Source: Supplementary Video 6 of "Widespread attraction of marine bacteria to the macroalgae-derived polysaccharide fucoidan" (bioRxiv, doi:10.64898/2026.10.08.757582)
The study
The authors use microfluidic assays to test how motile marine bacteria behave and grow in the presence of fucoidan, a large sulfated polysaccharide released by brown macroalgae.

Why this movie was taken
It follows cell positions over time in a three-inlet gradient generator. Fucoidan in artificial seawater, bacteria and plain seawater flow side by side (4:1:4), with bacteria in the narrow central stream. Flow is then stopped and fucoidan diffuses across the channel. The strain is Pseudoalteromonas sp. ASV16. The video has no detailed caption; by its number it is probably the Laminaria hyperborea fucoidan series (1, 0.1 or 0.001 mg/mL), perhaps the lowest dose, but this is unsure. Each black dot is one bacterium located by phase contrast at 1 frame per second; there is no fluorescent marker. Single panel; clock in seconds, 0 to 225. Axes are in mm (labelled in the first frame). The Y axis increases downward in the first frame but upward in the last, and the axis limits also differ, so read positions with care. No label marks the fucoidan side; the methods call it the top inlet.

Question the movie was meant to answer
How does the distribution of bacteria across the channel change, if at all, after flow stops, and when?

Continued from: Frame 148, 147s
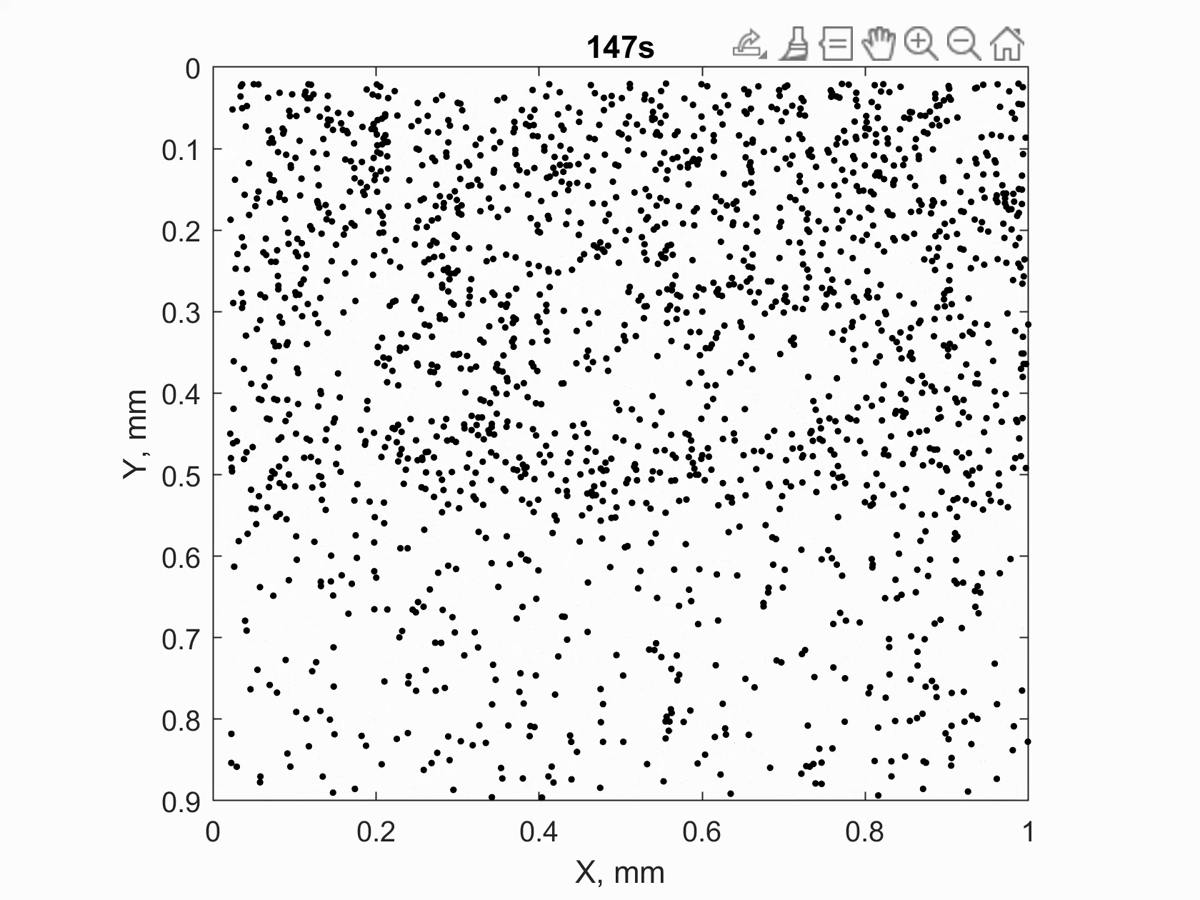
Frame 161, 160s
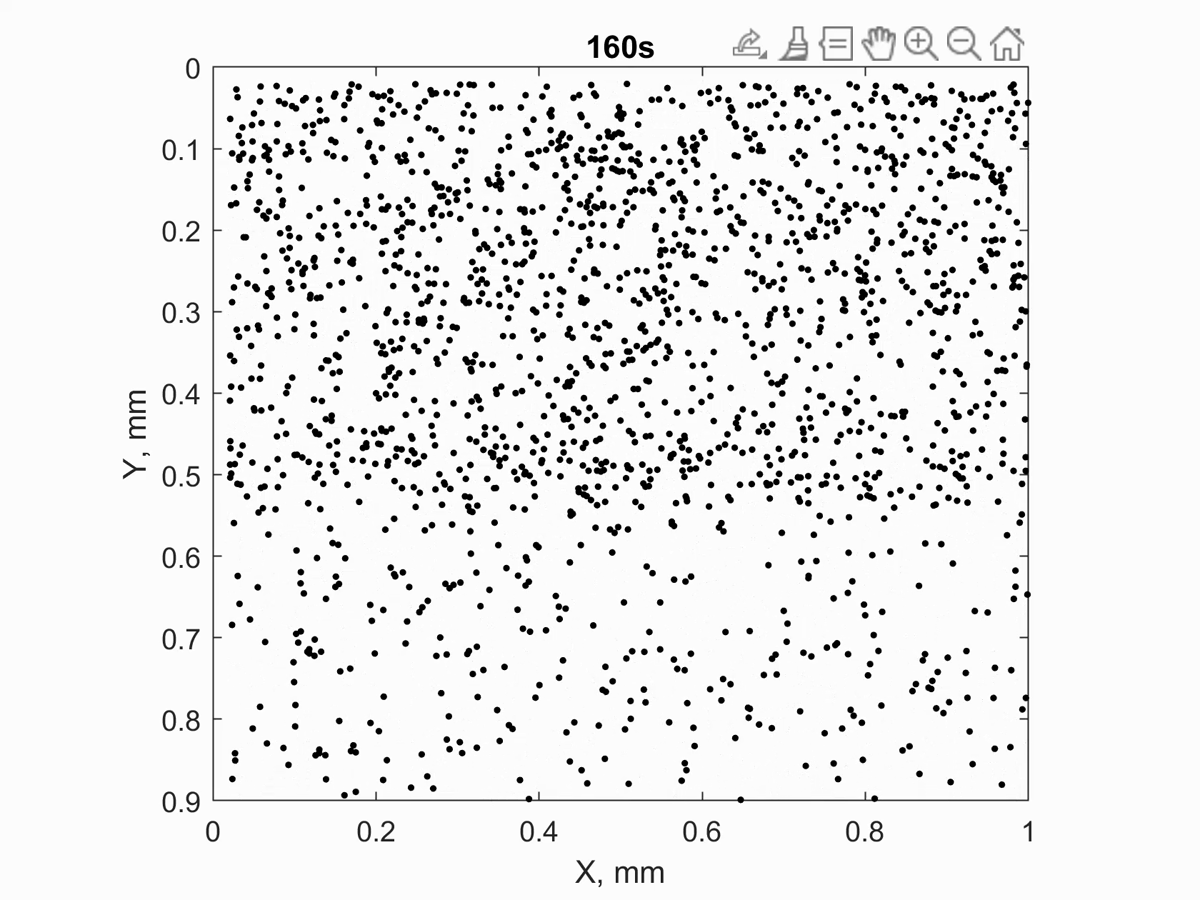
ASV16 swimmers are refilling the zone between the central band and the low-Y population. The zone at about 0.35 to 0.42 mm gains about a tenth over these 13 s, with peaks at 156 and 159 s that exceed ordinary counting fluctuation, and by 160 s cells form a nearly continuous population from low Y to the band. Cells below 0.15 mm meanwhile continue to decrease slightly. Swimmers are thus spreading back from the far low-Y flank toward the stream, as expected if the pull toward the presumed fucoidan side is easing.

The contrast with the band's other edge is explained by who lives there. Density still drops sharply near 0.54 mm because non-swimming cells fill the old stream and end at its boundary, and few swimmers have yet returned to the high-Y side, which is at about its sparsest. No steep chemical step is needed at that line.

The high-Y cluster near 0.80 mm is missing at 160 s but is present in many seconds of this interval, so fixed detections that come and go remain its likeliest explanation.

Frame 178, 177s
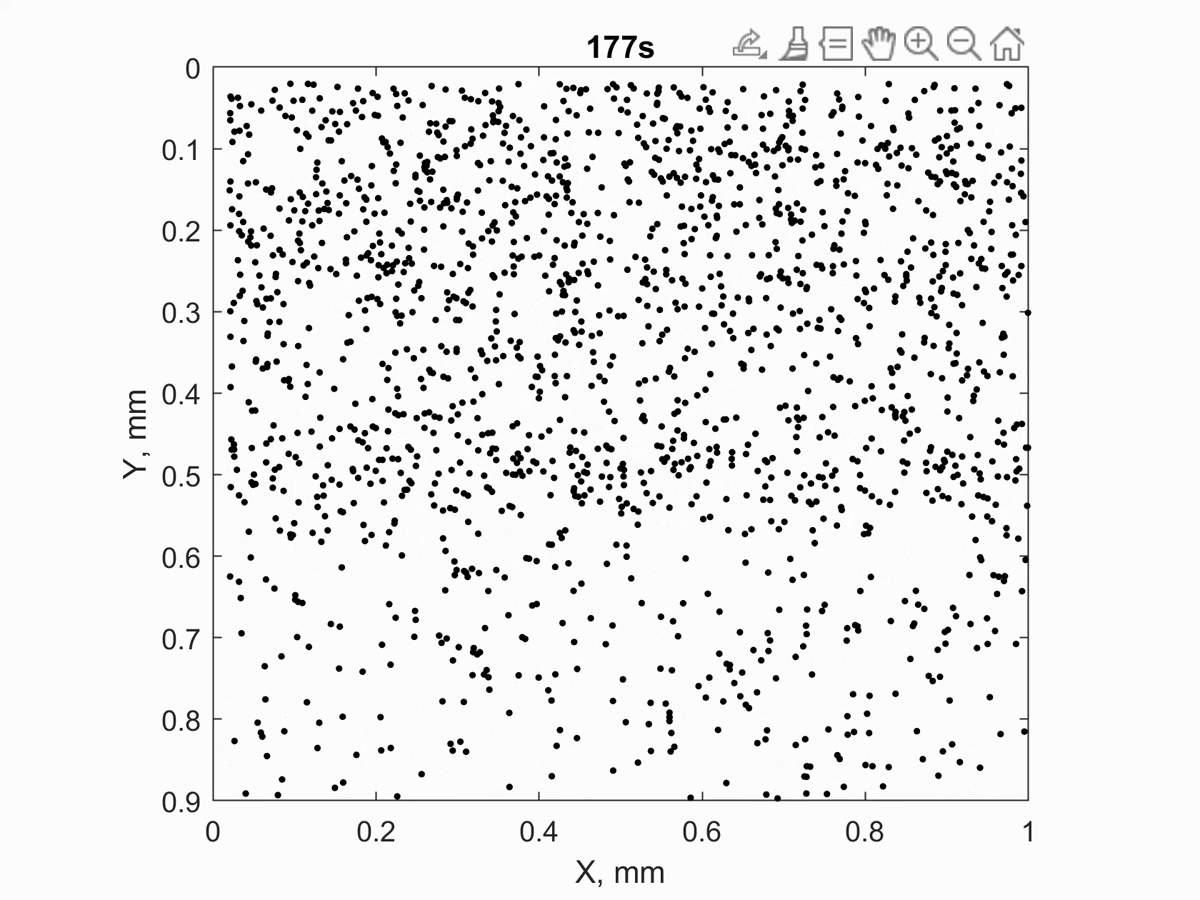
ASV16 cells continue a slow relaxation over these 17 s. The low-Y population, on the presumed fucoidan side, loses a few percent throughout. The sparse zone at about 0.35 to 0.42 mm is less full than its peak near 160 s but remains fuller than at 88 s, when it was emptiest. Its further ups and downs, clearest around 168 to 171 s and fuller at 174 s, are within counting fluctuation.

The central band persists at about 0.43 to 0.54 mm, still made up largely of cells that stay in place. Beyond its outer edge, scattered cells out to about 0.65 mm become slightly more numerous, and the high-Y half as a whole stops thinning. A few swimmers are probably starting to return to that side.

Nearly three minutes in, fucoidan has probably diffused across much of the band. Band cells do not respond because they do not swim, so only the swimmers can test attraction. They remain about three times as numerous on the low-Y side as beyond the band, although less crowded there than a minute before.

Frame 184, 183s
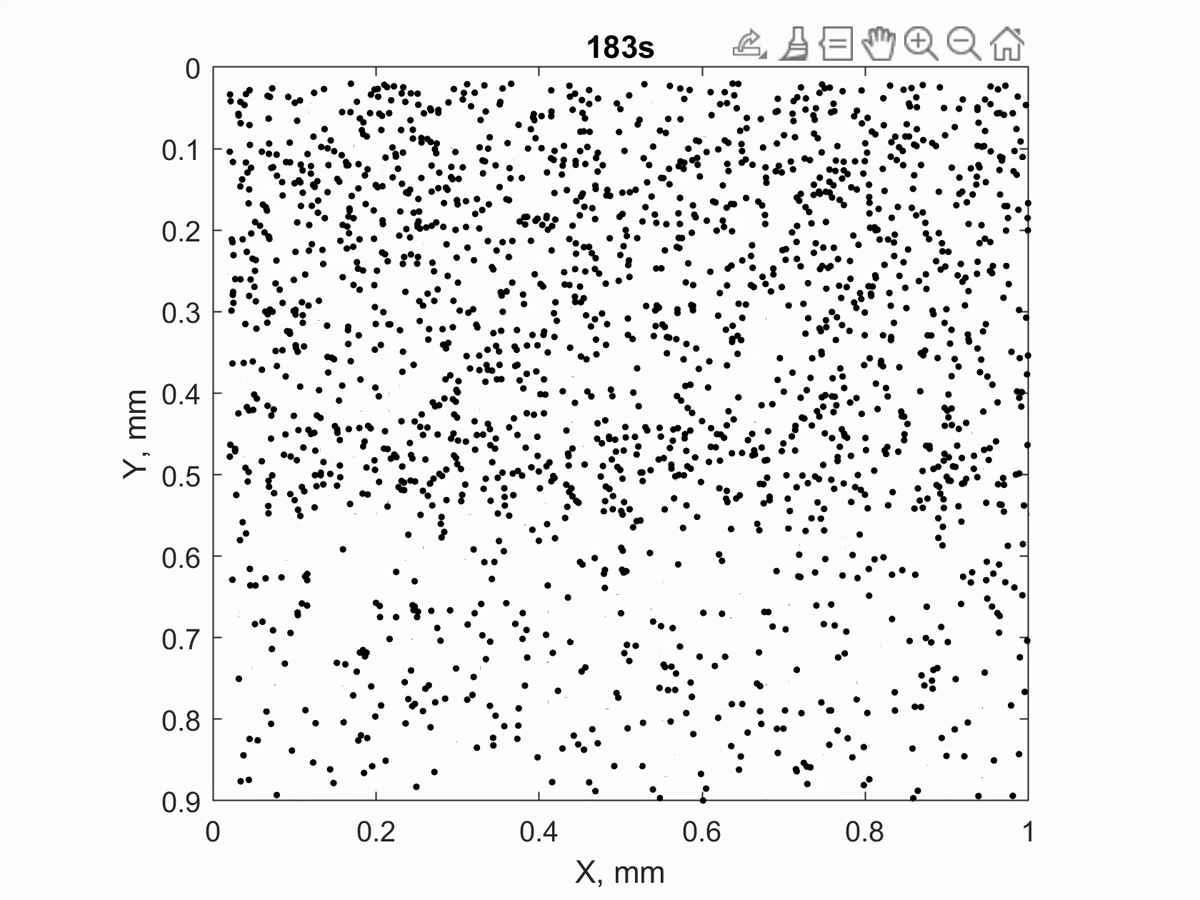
ASV16 cells keep the same overall distribution over these 6 s, still densest on the presumed fucoidan side, with cells below 0.15 mm decreasing by a further few percent. The sparse zone at about 0.35 to 0.42 mm stays partly filled. Its apparent clearing at 181 to 182 s and refilling by 183 s amount to about ten cells, no more than chance.

The band's outer edge loosens, with cells out to about 0.6 mm around 180 to 181 s, beyond ordinary fluctuation at 181 s, then tightens again near 0.55 mm. Some swimmers therefore probably do cross it. The high-Y half holds slightly more cells at 183 s than at 177 s, but it remains sparse and the gain is small. Taken with the slow loss at low Y, this fits a bias that is weakening without having vanished.

A cluster near 0.86 mm occupies the same spot at 177 and 183 s, so it is probably attached cells or a fixed detection.

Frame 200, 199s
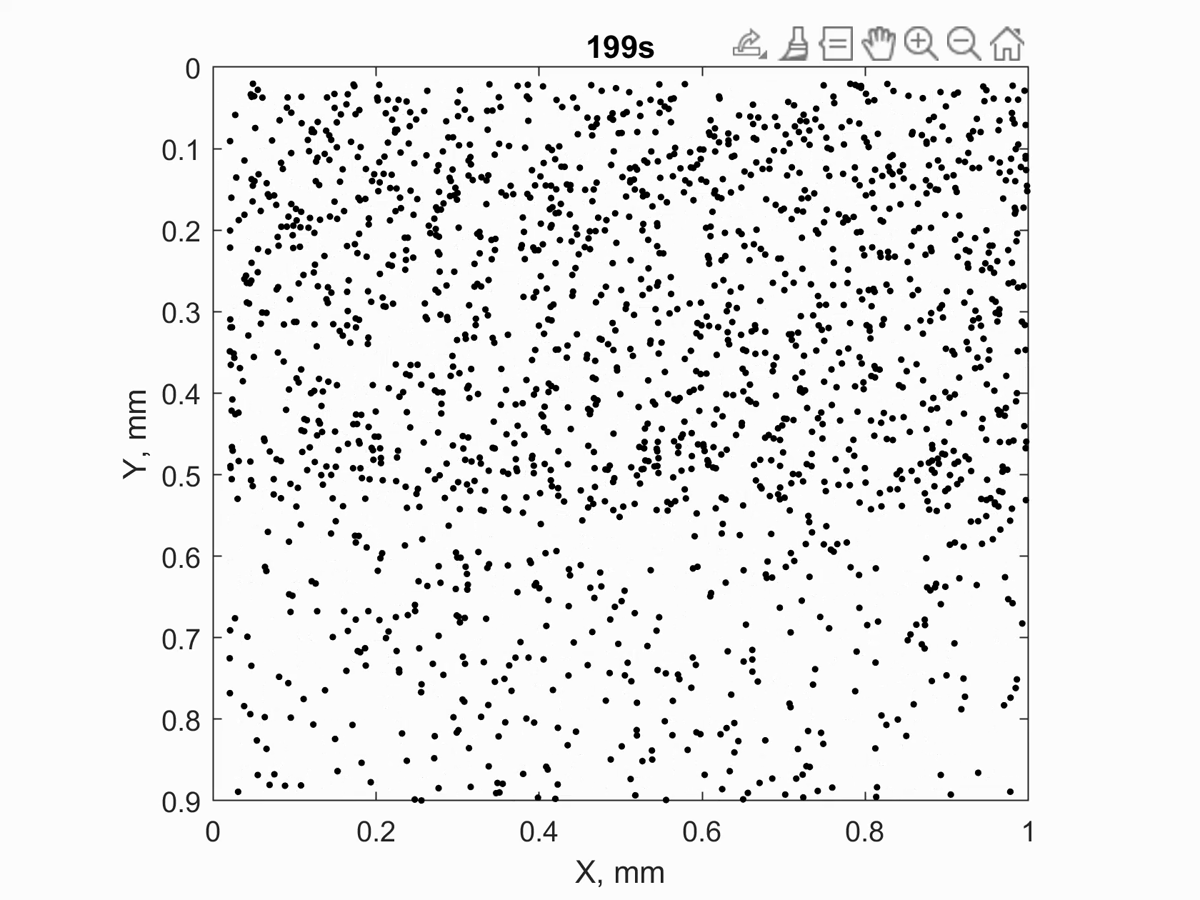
ASV16 swimmers continue to spread back from the presumed fucoidan side toward the central stream. The zone at about 0.33 to 0.42 mm is sparse at 188 to 192 s, then fills markedly at 196 to 197 s and is still well occupied at 199 s, a larger rise than counting fluctuation gives. Cells at 0.15 to 0.33 mm decrease by about 6% over the interval, and those below 0.15 mm stay about a quarter below their earlier plateau. The low-Y population is therefore slowly depleting as the gap fills.

The band's outer edge loosens to about 0.6 mm at 186 s, then tightens by 188 s and still lies near 0.54 mm at 199 s. That edge belongs mainly to non-swimming cells. Swimmers are slightly more numerous beyond it than a minute before, but they have not repopulated the high-Y half.

A tight cluster near 0.6 mm appears at 196 s but not at 194 or 199 s. It is probably a passing aggregate or particle, or a spurious detection, because chemotactic gathering should build up and persist.

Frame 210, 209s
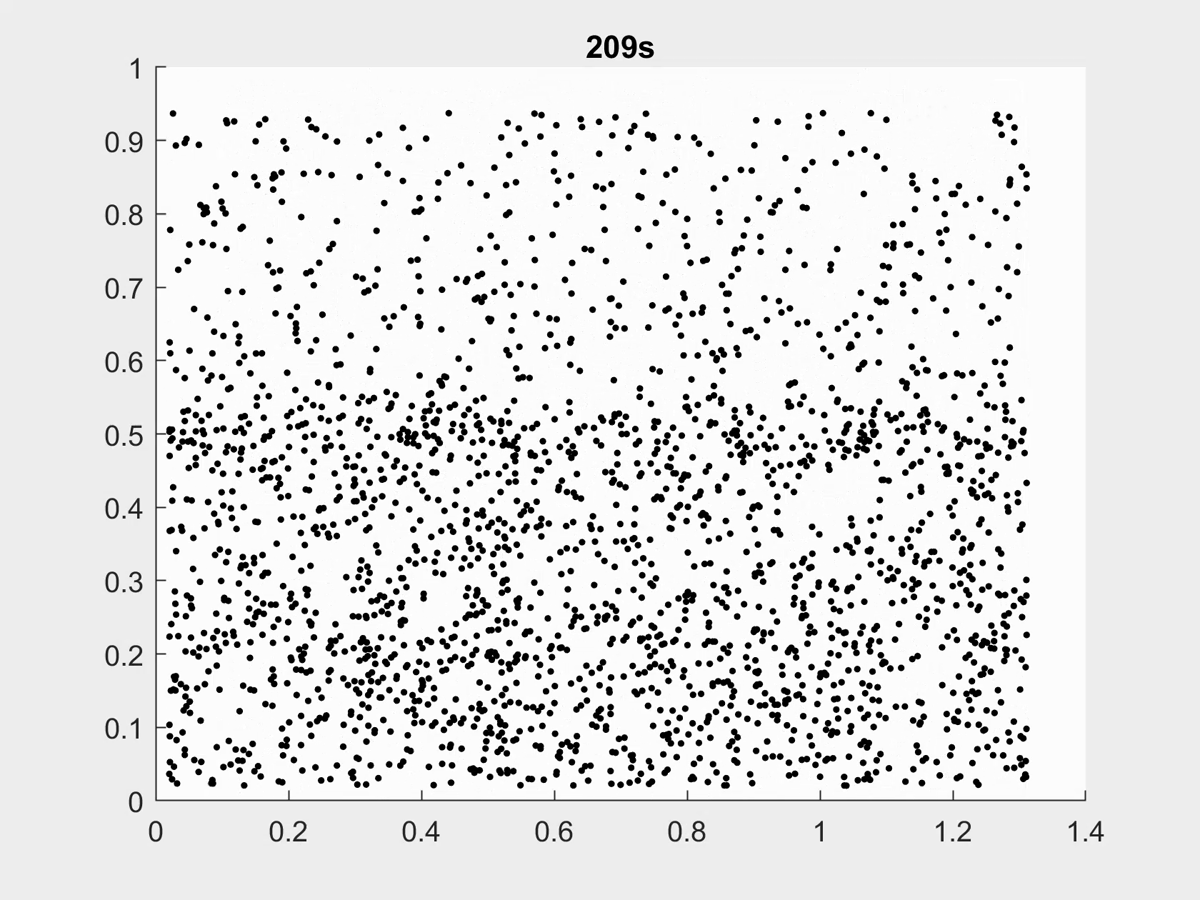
ASV16 cells remain denser on the presumed fucoidan side, and the apparent reversal at 209 s comes from the Y axis being plotted upward. By Y value, the dense population is still at low Y and the high-Y half is still sparse. The low-Y crowding continues to ease: cells below 0.15 mm fall by about a tenth over these 10 s. A small part of that drop may come from dots overlapping more in the compressed view. The zone at about 0.33 to 0.42 mm stays well occupied, and the stream's outer edge remains near 0.54 mm, with a few cells beyond it.

The wider view at 209 s adds two checks. The asymmetry runs along about 1.3 mm of channel, so it is not a local patch, and the newly shown strip beyond 0.9 mm hides no accumulation of cells that fled fucoidan. A channel-wide cause is therefore likely. A standing but weakening chemotactic bias fits best, since flow along the channel has long been negligible and the same high-Y region yielded many more detections at 0 s. The axis flip makes the fucoidan side less certain than the inlet order alone suggests.

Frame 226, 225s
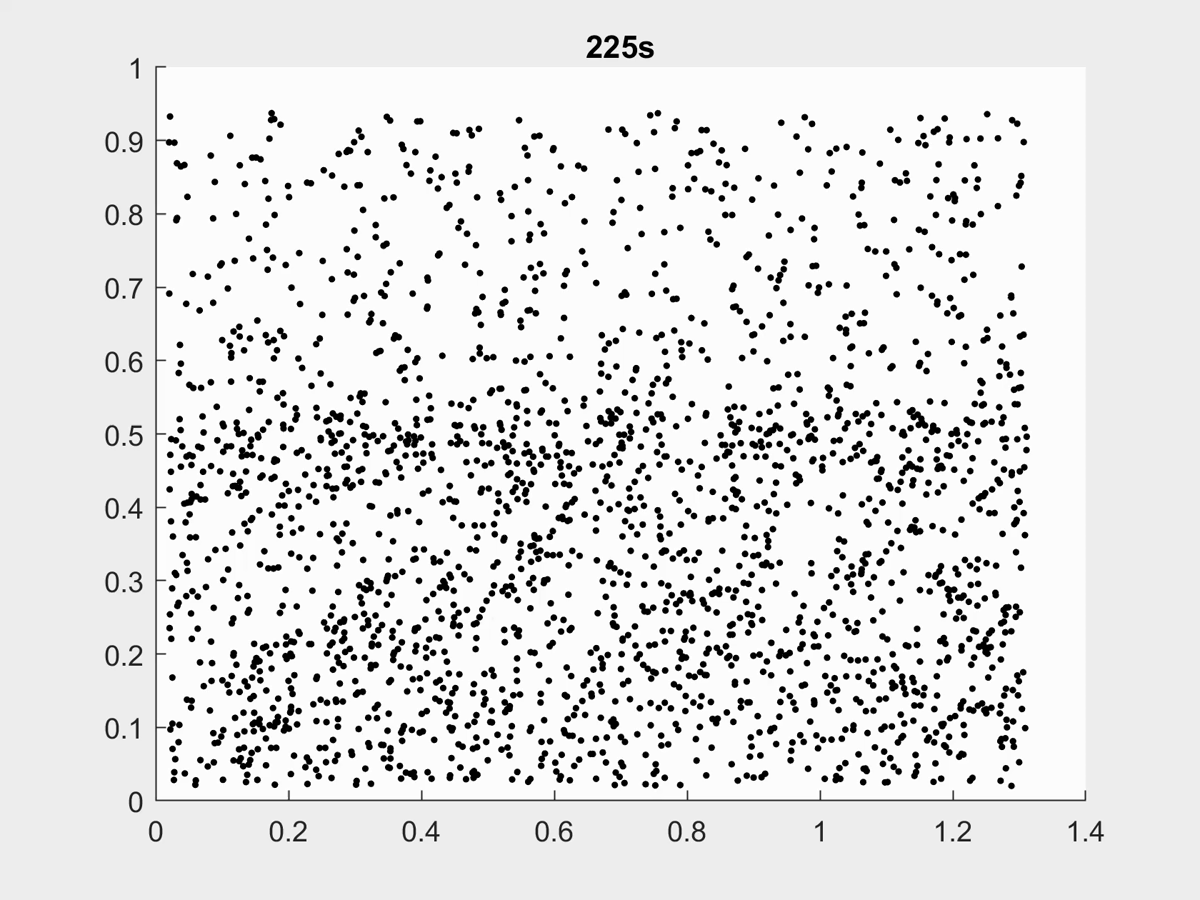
ASV16 cells end the movie still one-sided toward the presumed fucoidan side, but less so than before. Within the region seen throughout, the low-Y flank holds about a quarter fewer cells than at 80 s, and the ratio of cells on the low-Y side of the band to those beyond it has fallen from about 3.5 to 2.6.

Cells are also appearing beyond the stream's outer edge: at 217 s they blur it out to about 0.65 mm, and over the last seconds this strip holds roughly a third more cells than at its emptiest. Swimmers are beginning to return across the old stream. The farther high-Y half has hardly refilled, so some of the cells missing from low Y have probably left the focal plane or the field.

Overall, swimmers gathered at low Y within about 40 s, stayed there until about 100 s and then relaxed, while roughly half of the stream's cells never swam. A transient response of this kind fits genuine but fading attraction better than weak or absent chemotaxis. Without a fucoidan-free control, the cue itself cannot be named.

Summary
ASV16 is a motile marine bacterium that is strongly attracted to the polysaccharide laminarin, most of all to its larger fraction (PMC10700628). Here two populations separate. Swimmers move to the low-Y flank (presumed fucoidan side): cells below 0.15 mm nearly double within 40 s, and their crest moves from about 0.3 to 0.14 mm within 18 s. The high-Y half thins steadily, reaching about half its starting number by 90 to 100 s. From about 100 s the low-Y crowding eases, and by 225 s the low-Y flank has lost roughly a quarter of its cells. The gap at 0.33 to 0.42 mm empties until about 90 s and then partly refills, with marked peaks at 156 to 159 and 196 to 197 s; most shorter fillings are within counting fluctuation. The strip just beyond the stream gains cells late, notably at 217 s.

The second population stays at 0.43 to 0.54 mm. Its cells first drift along the channel with the dying flow (about 10 µm/s, nearly zero by 25 to 30 s). After that, about half reappear within a few micrometres each second, so they are non-motile cells marking the inlet stream, as in a similar stop-flow device (PMC10365836).

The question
Yes, the distribution changes. Swimmers shift strongly to one side: the ratio of cells at low Y to those beyond the band rises from about 1.5 at 0 s to 2.7 at 40 s and 3.5 at 80 to 160 s, then falls to 2.6 by 225 s. The Y axis is flipped from 209 s, but the dense side is still low Y. If low Y is the fucoidan side, this is rapid, transient attraction, and repulsion is unlikely.

Residual flow is a poor explanation, because it ran along the channel and died away. Uneven detection is too, because the high-Y half was well populated at 0 s. Four other position recordings from the study support this: three shift to low Y within about 40 to 90 s, one shifts to high Y, and all relax toward symmetry over several minutes. Their strains and doses are not stated here. Dose, inlet side and the lack of an identified fucoidan-free control leave the cue unproven. The total count in view also falls by about a quarter, so some late loss at low Y may be cells leaving the focal plane.

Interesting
1. The response peaks and fades within minutes. A polymer the size of Laminaria fucoidan (about 1,500 kDa in one extract, PMC6835690) should keep its gradient far longer, whereas small solutes would even out across a channel about 1 mm wide in a few minutes. Co-released solutes or fragments are therefore a good guess, but adaptation or degradation could also end the response, and ASV16 prefers large laminarin. Confidence is low. Dialysed fucoidan, its small-molecule fraction and plain seawater, with inlets swapped, would separate these.

2. About half of the stream's cells do not swim. They give a built-in control for flow and mark where the gradient began, and their persistence says nothing about sensing. I am confident of this; whether they are dead, unflagellated or resting is unknown. Viability and flagellar staining would tell.

3. Swimmers emptied the high-Y half from 0.3 mm or more away, faster than fucoidan could reach them. They may have wandered into the gradient and been retained, or sensed a faster solute. Tracking single cells for directional bias at each distance from the stream would test this.

